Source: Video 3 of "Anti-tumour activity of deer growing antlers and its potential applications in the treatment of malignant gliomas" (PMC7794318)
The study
The authors treat human glioblastoma lines and non-cancerous human lines with a water extract of growing red deer antler (DAV) and test proliferation, colony formation, migration, cell cycle and cell death.

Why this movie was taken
It belongs to the scratch assay. HACAT keratinocytes or T98G glioblastoma cells were grown to one day past confluence, scratched with a p200 pipette tip, washed, and kept in 0.5% serum medium alone (control), with 1 mg/mL DAV, or with 10 ng/mL EGF. The caption and frames do not say which line or treatment this is; the cobblestone-like sheet suggests HACAT, and the treatment is unsure (EGF is possible). Single panel, transmitted light (633 nm laser, 10x objective), no fluorescent marker. Images were taken every 30 min for about 15 h, starting right after treatment; 2.07 µm per pixel, so the field is about 1.06 mm wide. No printed clock or scale bar.

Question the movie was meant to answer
How do the cell sheets on either side of the scratch behave over time, and does the gap area change?

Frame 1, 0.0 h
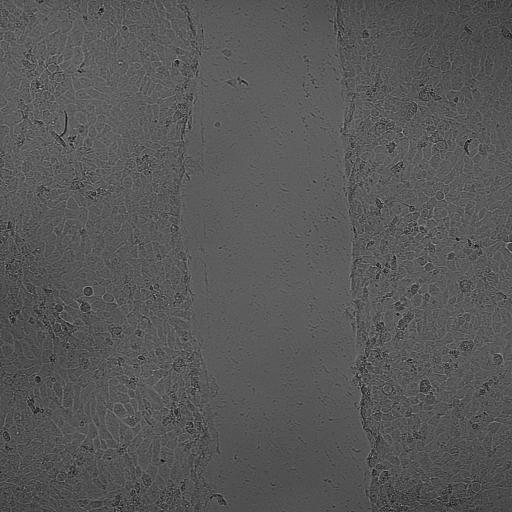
The system is a confluent human cell sheet, probably HACAT keratinocytes, that has just lost a strip of cells to a pipette tip. In epithelial sheets like this, cadherin junctions couple neighbours mechanically, integrins anchor them to the substrate, and contact with neighbours on all sides restrains crawling and division. Known work shows that a scratch gives edge cells a free side, and damaged cells release ATP and calcium signals. Over the following hours, Rac-driven actin polymerisation pushes out lamellipodia, and leaders pull followers through their junctions, often with EGF receptor-ERK signalling behind the front. In 0.5% serum outside growth drive is low, so closure within 15 h should report mainly migration, along with any stimulus from EGF or extract, if one was added.

At this moment the sheets are wounded but not yet advancing. Tightly packed polygonal cells fill both sides, and a cell-free gap of roughly 300-350 µm separates them, holding only fine debris. The margins are ragged and dark, probably from cells torn, retracted or folded back by the tip, and no broad lamellipodia are evident. Scattered rounded cells on the sheets could be mitotic, dying or loosely attached; one unlabelled frame cannot distinguish these.

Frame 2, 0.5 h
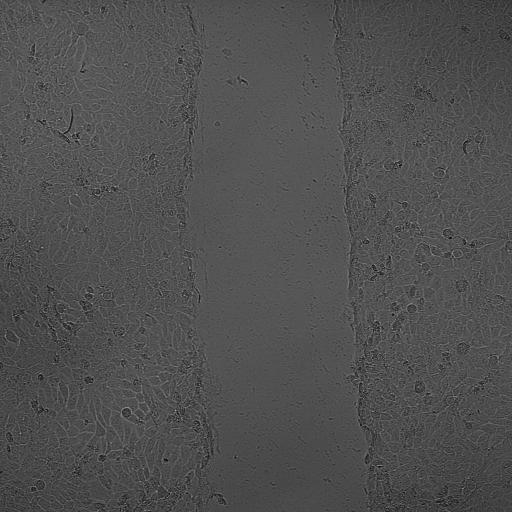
Both sheets have begun moving into the wound as connected layers. Cells and attached clumps hundreds of micrometres behind each margin have shifted about 10 µm toward the gap, while debris on the bare substrate stays put, which argues against stage drift. The margins advance unevenly, by up to about 15-20 µm on part of one side and only a few micrometres elsewhere, so the gap is slightly narrower.

Such early movement deep in the sheet probably reflects relief of crowding, elastic recovery after the scratch and cryptic crawling by follower cells, transmitted through junctions. In other epithelia, activation spreading back from the edge often takes hours, so leader pulling alone is a weaker explanation. Broad lamellipodia are still not resolved.

In one sheet, a large flattened cell appears to have become a smooth sphere, probably mitotic rounding in a cell already committed to divide, although detachment or death remains possible.

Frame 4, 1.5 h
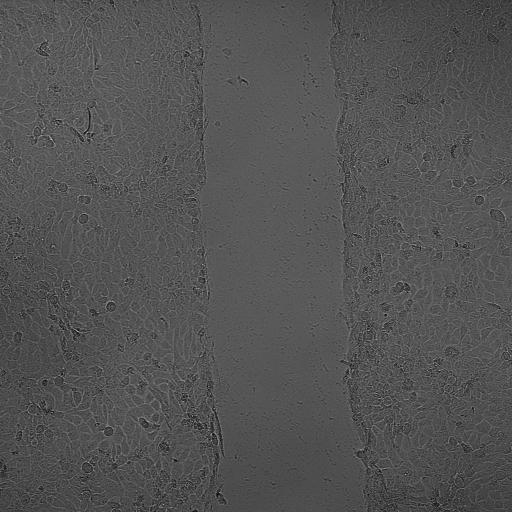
Both sheets are now flowing toward the wound, and their interiors are outpacing their edges. Cells 150-260 µm behind each front moved about 20-27 µm in this hour, and one loosely attached fibre about 35 µm, while the margins gained on average only about 17 µm on one side and 10 µm on the other. The shortfall lies mainly in the first tens of micrometres behind each margin, so cells there must be compacting, overlapping or thickening. Wound debris remains fixed. This supports broad pressure release plus follower crawling, probably with tension or adhesions restraining the rim, over pulling by leaders alone. Sheets of HACAT cells can in fact start long-range coordinated crawling with no free edge at all, driven through the EGF receptor (PMC6131553).

Recessed stretches of the margins advanced most, about 25-30 µm, straightening the fronts and narrowing the gap by roughly 10%. Some edge cells may be re-spreading over matrix exposed by retraction; broad lamellipodia are still not evident.

Several cells are rounding within the moving sheets. One large flat cell became spherical, then a compact oval, as in mitosis, but separated daughters are not resolved. The sphere noted earlier is now elongated, leaving division or death possible.

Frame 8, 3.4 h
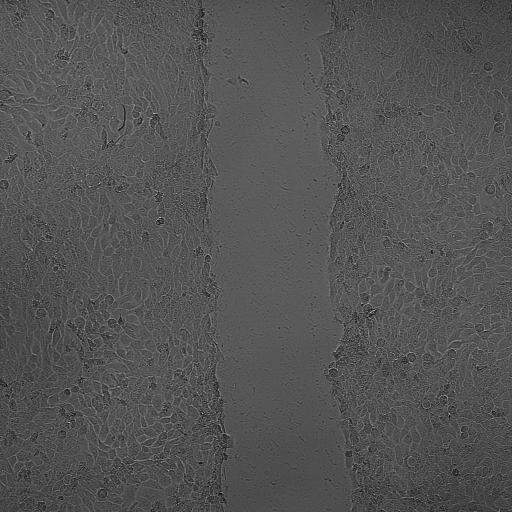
The two fronts are now closing unequally, and both sheets still feed cells toward them faster than they advance. One margin gains about 25 µm on average, up to about 45 µm in places, while the opposite margin gains only about 10-20 µm, so the gap narrows by roughly 15%.

Behind the slower front, cells 150-330 µm back travel about 50-55 µm and a loosely attached fibre about 70 µm, so cells are still piling into the rim, which stays dense and dark. Behind the faster front, cells at that distance move about 45-50 µm but those nearest the margin only about 25-30 µm, matching the edge's own gain. That rim is probably releasing and converting inflow into spreading, with compaction shifted further back. Interior speeds have risen rather than faded since the scratch; pure pressure release should decay, so active crawling by followers probably now dominates.

Thin, smooth-edged sheets extend along parts of the faster margin, probably lamellipodia pushed by Rac-driven actin, with smaller flaps on the other side. Stretches still carrying dense material lag, consistent with local restraint.

In the faster sheet, a cell that was a large sphere from 1.9 to 2.9 h is replaced by two neighbouring bodies at 3.4 h, a probable division far behind the margin; migration remains the main visible contribution.

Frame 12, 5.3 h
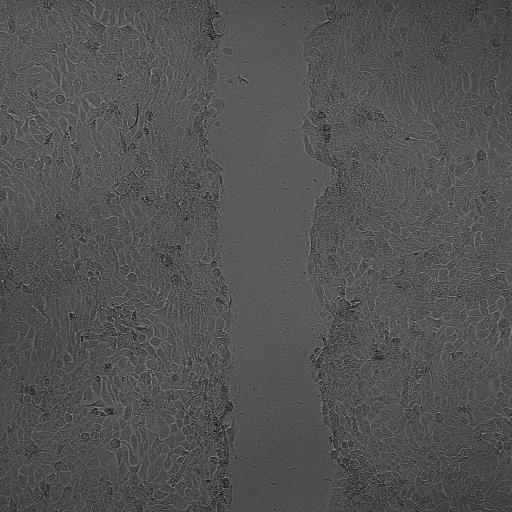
The faster sheet now spreads into the wound almost as one unit, whereas the slower sheet is still packing cells behind its edge. The faster sheet gains about 30 µm on average and 40 µm along its main lobe, and cells 35-260 µm back move 33-40 µm, so its rim and followers now keep pace. The slower sheet gains about 10-30 µm, while its cells 150-260 µm back travel 50-60 µm and those next to the margin only about 18 µm. The fibre riding on it moves only about 30 µm, probably because it is caught and turning on the surface, since the cells around it do not slow. Inflow that grows hours after the scratch fits sustained follower crawling better than decaying pressure release. The gap narrows by about 20-25% in most places.

The faster front now bulges forward in broad, smooth-edged lobes, probably led by flattened cells with Rac-driven lamellipodia. Between two lobes, a dense notch barely advances, consistent with local restraint by folded or damaged cells. Such lobes fit leader-guided migration, but uneven release of a pushed rim could produce them too. No division is clear enough to credit for closure.

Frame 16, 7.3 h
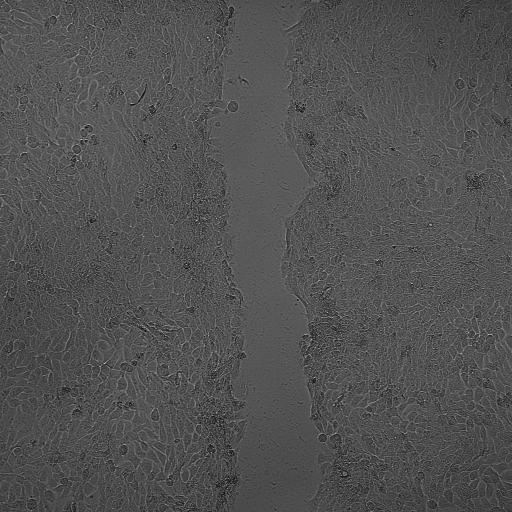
The sheets are closing faster, with most of the gain still coming from one side. Its main lobe advances about 50 µm, near 25 µm/h, and cells roughly 200 µm back follow by about 35 µm, so junction-coupled followers nearly keep pace while the front probably stretches slightly. The thin, curved rim fits spreading cells driving Rac-dependent protrusion, though this contrast cannot show traction. The dense notch, which lagged before, now advances about 25-40 µm, perhaps drawn along by the neighbouring lobes as its restraint weakens.

The opposite margin gains only about 10-25 µm, yet cells about 200 µm behind it move about 40-50 µm, so they are still packing behind a restrained edge. The gap loses roughly 25-45% of its width.

Division is under way in the moving tissue. Within the slower sheet, two spheres some 240-290 µm behind the margin are each replaced by a closely paired set of bodies at 7.3 h, as expected when a mitotic cell cleaves. One cell protruding from the slow margin rounds into a sphere by 6.8 h, possibly for mitosis, possibly losing adhesion; no daughters are visible there. These events add little area, so migration remains the supported mechanism.

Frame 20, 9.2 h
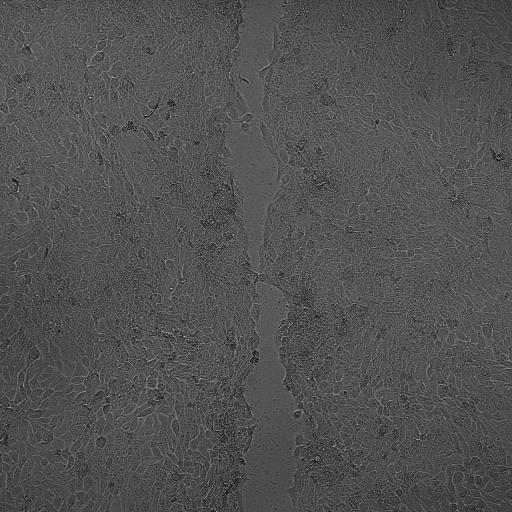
The two sheets have made their first contact. Between 8.7 and 9.2 h, cells leading the main lobe reach the opposite margin and form a narrow bridge that splits the wound in two. Contact inhibition of protrusion and new cadherin junctions would be expected there, but neither can be seen yet.

Closure is accelerating: away from the bridge the gap loses roughly 40-70% of its width. The faster sheet still leads, gaining about 40-50 µm, while the slower margin now contributes about 15-40 µm. In the notch, the edge advances about 70-80 µm but the dense clump behind it only about 25 µm, so neighbouring cells are probably spreading past the restraint. The smooth concave rim beside the bridge suggests tension, perhaps from an actin cable, though lamellipodia could also explain it.

The cell that rounded at the slow margin is cleft into two equal, touching bodies at 7.7 h. They separate by 8.2-8.7 h and stay attached to the margin, which makes mitosis, rather than detachment, the clear reading. One division adds little area, so migration and spreading still dominate.

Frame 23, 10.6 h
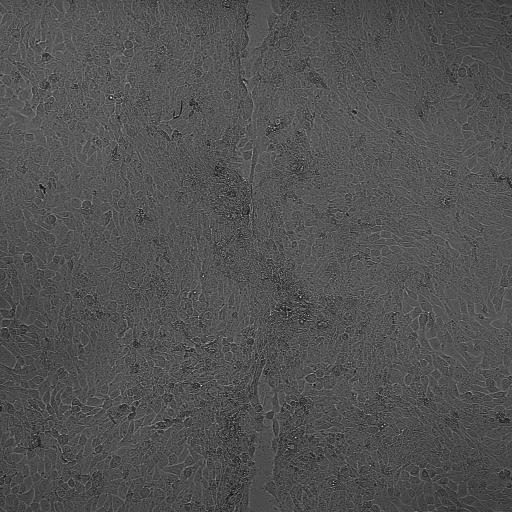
The two sheets are now joining along a seam that spreads from the first contact. That bridge grows into a closed stretch roughly 300 µm long, and new contacts on either side cut the remaining wound into a narrow slit and small pockets. Such zippering probably combines lamellipodia meeting across tapering ends with new cadherin adhesions, although lobed, nearly parallel fronts would also meet progressively without any active pull.

The faster front gains about 45-55 µm where it is unobstructed, and the slower one about 15-40 µm. Opposite the dense notch, which again lags, the slower sheet supplies about half of the closure. At the farthest open end, the gap loses roughly 60% of its width.

Attached markers behind the joined stretch keep moving about 15 µm per half hour after the fronts meet there. Contact has therefore not yet halted the followers, which are probably compacting cells at the granular seam; intact junctions cannot be confirmed.

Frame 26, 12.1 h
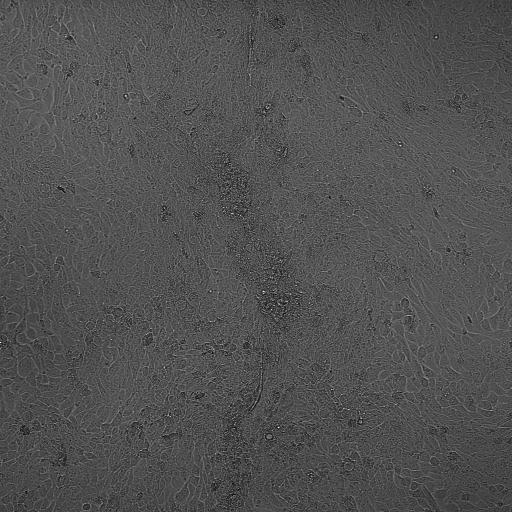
The two sheets have essentially closed the wound, and it is now one continuous cell layer at this resolution. The open ends, still about 35-50 µm wide at 10.6 h, collapse within an hour, so little substrate remains exposed by 11.6 h. Only fine linear traces persist, including a curved, refractile ridge about 120 µm long that changes little afterwards; it is probably a fold, an overlapping margin or an unhealed slit.

The tissue now brakes from the seam outward. Within about 35-70 µm of the junction line, the combined approach of the two sheets falls from roughly 17 to 9 µm per half hour, having been above 20 just before closure. Cells 260-330 µm back barely slow and still converge at about 26-29 µm per half hour, or roughly 40 µm from each side over the interval. Such a graded stop fits contact inhibition of locomotion or crowding at the seam while followers farther back keep crawling; motion alone cannot separate these. The band between slow and fast cells must therefore be compacting or thickening, and dense, granular cells remain crowded along the seam. No clear division contributes here, so migration and spreading remain the supported route to closure.

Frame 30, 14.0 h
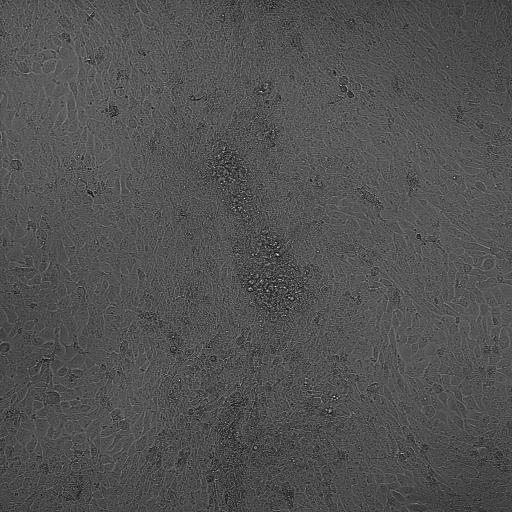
The sheets have fused into one layer, and the seam has almost stopped closing in on itself while the tissue behind keeps arriving. The curved ridge, which I had read as a fold or unhealed slit, thins by 13.5 h and is gone by 14.0 h, and the upper trace fades too, so cells have probably spread over or sealed the last discontinuity. Cadherin junctions would be expected there, but this contrast cannot show them.

Within about 70 µm of the seam, the two sides now approach each other by only about 4-7 µm per half hour. At 150-200 µm the approach slows from about 21 to 14, and at 260-330 µm from about 26 to 21, so the braking spreads backward through both sheets. The steady inflow must go somewhere: around the dense patch, seam material slides about 20-45 µm along the junction line, and the patch's coarse, refractile texture expands roughly fourfold in area as it becomes packed with distinct rounded bodies. This suggests cells heaping up or rounding under compression. In other epithelia crowding drives live-cell extrusion (PMC12571905), but dying cells or accumulated scratch debris could look similar.

A few touching round cells appear away from the seam at 13.5 h; they could be dividing or loosely attached.

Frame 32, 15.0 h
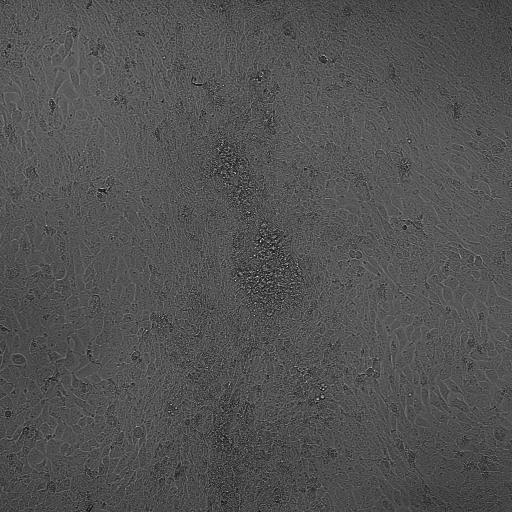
The joined sheet is settling: no gap reopens, and convergence on the seam is fading throughout the tissue. Cells next to the seam approach each other by only 1-2 µm per half hour. Farther back, at 260-330 µm, the combined approach falls from about 22 to 14 µm in the last half hour, with each side moving about 16-20 µm over the whole hour. The slowing that began at the seam has thus reached the followers, as contact inhibition or jamming of a crowded sheet would produce, but it is not arrest, and the final drop rests on one interval.

Some inflow is being diverted along the former wound. Above the dense patch, seam material slides about 20 µm along the junction line while the lower seam hardly moves lengthwise, so the tissue extends along the seam. Beside the lower seam, the two sheets slide lengthwise in opposite directions at about 10-15 µm per half hour, so the flanks are shearing past each other. Cell rearrangement or stretching could produce this; individual neighbour exchanges are not resolved. The patch persists without further clear growth, and its rounded bodies look less distinct at the end; heaping may have levelled off, though re-flattening or focus could explain that.

The touching round cells are no longer recognisable by 14.5 h, consistent with re-spreading or detachment. Overall, collective migration and spreading closed the gap by about 12 h, with little visible contribution from division; the stimulus cannot be inferred from this movie alone.

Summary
A confluent epithelial sheet, probably HACAT, closes a scratch by moving as a connected layer. In such sheets, cadherins couple neighbours, integrins grip the substrate, and Rac-driven lamellipodia extend free edges.

Within the first half hour, cells up to about 330 µm back moved toward the wound at 8-11 µm per half hour, and this inflow rose to about 15 µm per half hour by 3-6 h instead of fading. Sustained follower crawling therefore explains it better than crowding release or leader pulling alone. From about 3.4 h, one margin released and spread as smooth-edged lobes, with followers nearly keeping pace. The other margin stayed dense and lagged behind its own interior until contact, contributing more from about 8-9 h. First contact came by 9.2 h, contacts spread along the seam by 10.6 h, and little substrate remained exposed by 11.6-12.1 h. The last seam traces disappeared by 14.0 h.

After closure, cells beside the seam nearly stopped approaching each other by 13 h, and slowing spread backward until distant followers also slowed by 15.0 h. Inflow meanwhile enlarged a dense seam patch and partly slid along the seam. At least five probable divisions were seen between 3.4 and 9.7 h, nearly all well behind the margins; migration and spreading dominated.

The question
Both sheets advance collectively and the gap closes, so the movie answers the question clearly for this field. The gap is about 300-350 µm wide at 0.0 h, roughly 240 µm at 3.4 h and mostly 110-150 µm at 7.3 h, though wider at the notch. It is bridged at 9.2 h and essentially gone by 12.1 h. Narrowing is unequal between sides and accelerates before contact. The 15.0 h frame shows a continuous layer with no reopening.

The movie cannot say whether DAV or EGF altered closure, because its treatment is unidentified. Companion movies with the same cobblestone sheet differ: Supplementary Video 1 is still partly open at 15 h, while Video 2 closes by about 8 h from a slightly narrower gap. Videos 4-6 show elongated cells entering the wound individually, which supports HACAT here. Without labels these remain comparisons, not treatment effects. Division's exact share is also unmeasured.

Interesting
1. Interiors outpaced margins, throughout closure on the slower side, and sped up over hours. The motion is clear; active crawling is moderately supported. HACAT sheets can crawl collectively without any wound edge, through the EGF receptor (PMC6131553). Traction force microscopy, lower plating density, and EGF receptor, Rac or Arp2/3 inhibition would separate crawling from pressure.

2. Motion stopped from the seam outward: near-seam approach fell from over 20 to about 4 µm per half hour within about 3 h, while cells 260-330 µm back kept converging at over 20, and a dense patch grew roughly fourfold between 12.1 and 14.0 h. The graded slowing is measured; contact inhibition and jamming are both possible, and extrusion is speculative, with dying cells and debris as alternatives. Confocal height maps, E-cadherin and YAP imaging, and a caspase reporter would help.

3. One sheet led, and a dense notch lagged between its lobes. Folded or damaged cells may restrain the rim locally, leaving neighbours to spread past. The lag is clear, the restraint a moderate guess. Laser-cutting the rim, viability dyes, or comparison with damage-free barrier-removal gaps would test it.

